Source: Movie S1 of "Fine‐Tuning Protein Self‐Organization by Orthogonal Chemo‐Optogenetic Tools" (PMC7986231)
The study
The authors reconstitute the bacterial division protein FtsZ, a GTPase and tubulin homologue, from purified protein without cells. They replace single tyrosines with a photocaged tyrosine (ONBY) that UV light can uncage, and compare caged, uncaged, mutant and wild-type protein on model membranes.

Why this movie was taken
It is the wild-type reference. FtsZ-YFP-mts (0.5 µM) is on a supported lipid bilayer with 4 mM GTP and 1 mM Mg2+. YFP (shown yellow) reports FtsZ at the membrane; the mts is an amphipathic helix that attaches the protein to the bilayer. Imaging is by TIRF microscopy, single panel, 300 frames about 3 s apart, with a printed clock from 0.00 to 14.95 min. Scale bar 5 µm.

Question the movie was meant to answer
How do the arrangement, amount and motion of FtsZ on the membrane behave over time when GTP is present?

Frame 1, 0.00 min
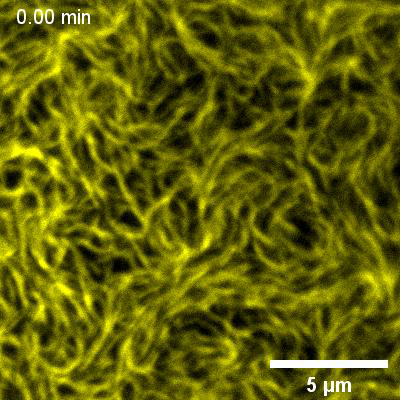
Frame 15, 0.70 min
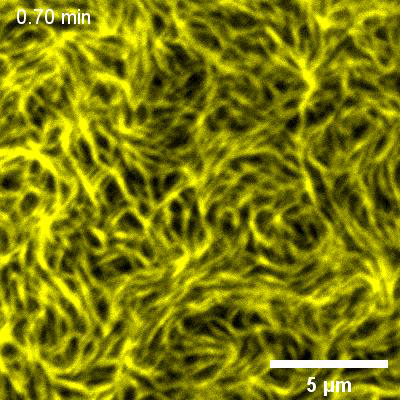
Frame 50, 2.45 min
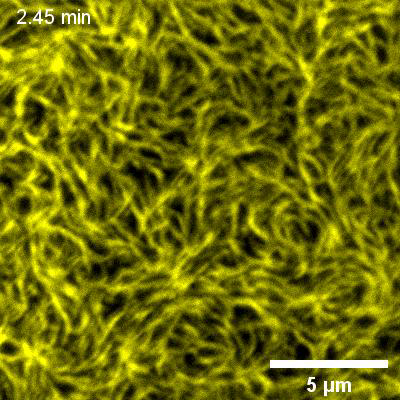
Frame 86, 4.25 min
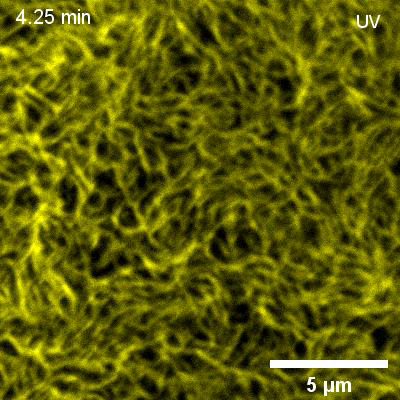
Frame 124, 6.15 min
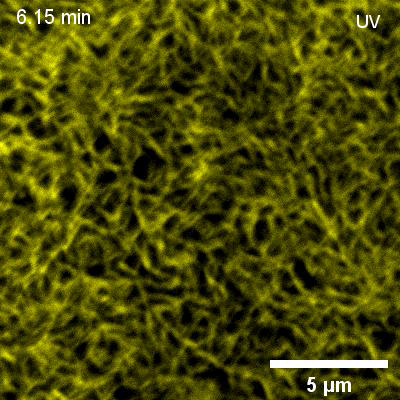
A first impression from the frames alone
One site keeps organising FtsZ for 15 min: a V-shaped bundle junction is succeeded by a Y-junction, a dense patch, and rebuilt arcs. Seen: two straight bundles meet in a V left of centre at 0.00 min, and the vertex is still recognisable at 3.40 min. Branching strands meet within roughly half a micrometre of that place at 5.55-6.15 min. A dense patch sits beside the junction from about 6.80-7.25 min. It then appears as a spot, arc, band and finally a cup at 14.95 min, while most neighbouring strands are replaced. The notes start this patch at 6.80 min and do not connect it to the early junction. Inference: overlapping filaments may act as a self-renewing nucleation or capture site, so place memory passes from a bundle node to a curved structure. A sticky membrane spot or a small stuck aggregate is the main alternative. Continuity across about 4-7 min was judged by eye from sampled frames.

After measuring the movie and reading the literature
A fixed FtsZ patch outlasts its surrounding network
In one movie of a purified bacterial division protein switched on by UV light, a bright patch forms beside, not at, an old bundle junction and stays put for about 11 minutes while strands around it rearrange; it may simply be a stuck clump that moving filaments touch.

What cannot be tested comes first: with one UV movie, no FRAP and no lipid channel, the cause of the patch is unknown, and the proposed handover from junction to patch came out unsupported.

The movie carries a UV label over about frames 51-150, so it is almost certainly Movie S3: caged FtsZ bundles turning into a finer, dimmer mesh after uncaging, as the authors describe.

The first reader saw one place organising filaments for 15 min. There are two structures. The V-shaped vertex holds its position until about frame 140 and fades. A bright patch appears about 0.6 um away, between the arms, and stands out continuously from about frame 79 (3.9 min), earlier than noted. Both coexist for about 3 min. At the patch's own position the early network was ordinary, and 26% of random spots would have a prominent early node this near.

The patch is real. After drift correction it is the strongest persistent spot of the late field, keeps within a few pixels for most of 200 frames, and stays bright while its surroundings lose about 60% of their signal. It alternates between spot and arc. But it is the top of a class: 20 spots here pass the same persistence test, 30 in caged protein without UV and 7 in wild type. I infer a fixed FtsZ-rich core touched by moving strands; dimming around frames 211-230 and its shift and dimming at the end argue against a wholly inert lump.

One result went against my first reading. Late hotspots as a group do lie near early nodes: 9 of 15 within 0.6 um, 3.9 expected (p=0.004). This fits a field-wide imprint rather than one special site. Across the first and last windows, 14 of 20 tiles correlate above the null, and masking hotspots barely changes the overall value (0.29 to 0.27). Over 8 min the counts are 20 of 20 here, 13 of 20 in caged protein and 1 of 20 in wild type. Memory therefore goes with the caged-protein movies, not with UV as such; with only ~73% uncaging, slow residual protein is a plain explanation.

Slow turnover of hydrolysis-poor FtsZ is known (PMC5979038; PMC7320174), as are long-lived defects (PMC10709145) and persistent networks of treadmilling filaments (PMC6917738). The source paper discusses neither patch nor memory, though its Fig. 3d kymograph shows lasting bands. I rate this a modest new case of a known kind, from one field.

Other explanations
1. Remnant of slowly exchanging caged or UV-damaged FtsZ within a field-wide imprint (about 30%). For: early and final maps correlate (0.29; 0.25-0.34 in every quadrant; 0.27 with seven hotspots masked); 9 of 15 late hotspots lie near early nodes; uncaging reaches only ~73% and activity collapses beyond 5 min UV. Against: this patch grew where the early network was ordinary.
2. Handover from the V vertex to a self-renewing capture site (about 10%). For: 0.6 um apart, overlap in time, the general excess of hotspots near nodes. Against: separate positions, coexistence for ~3 min, vertex fades in place, 26% chance proximity.
3. Drift, camera pattern or display artefact (<5%). Drift corrected; early-late correlation peaks at the drift offset (-10,1), not zero.

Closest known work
Nearest: PMC10709145 (opened, passages): FtsZ nematic defects at high density have limited mobility and typically outlast the observation, while monomers live ~7 s in filaments. Same: lasting places in a turning-over layer. Differs: FtsA-anchored, no UV switch, no bright patch.
PMC6917738 (opened, passages): same temporal-autocorrelation measure; ZapA makes networks persistent without slowing treadmilling. Differs: crosslinker, not uncaging.
PMC5979038 (opened, passages): same construct; rings grow from nucleation points; residence 11.5 s; GTPase-deficient T108A almost no turnover. Differs: no site followed through a bundle-to-ring switch.
PMC7320174 (opened, passages): low-GTPase D212G gives static rings; immobile membrane FtsZ gives a static mesh.
PMC6566678 (opened, passages): little overlap.
Left as new: only the measured persistence of pattern position across one light-triggered switch.

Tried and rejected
Vertex as patch precursor: rejected on position and coexistence. Patch unique to the field: rejected, 20 spots pass the persistence test. My first view that early nodes and late hotspots are unrelated: withdrawn after 9 of 15 against 3.9 expected; several radii were tried. Onset at 6.8 min: rejected. Camera-fixed pattern: rejected. Hotspots as sole cause of the memory: rejected by masking. Wholly rigid aggregate: weakened by dimming and shape change. WT low memory held with and without drift correction.

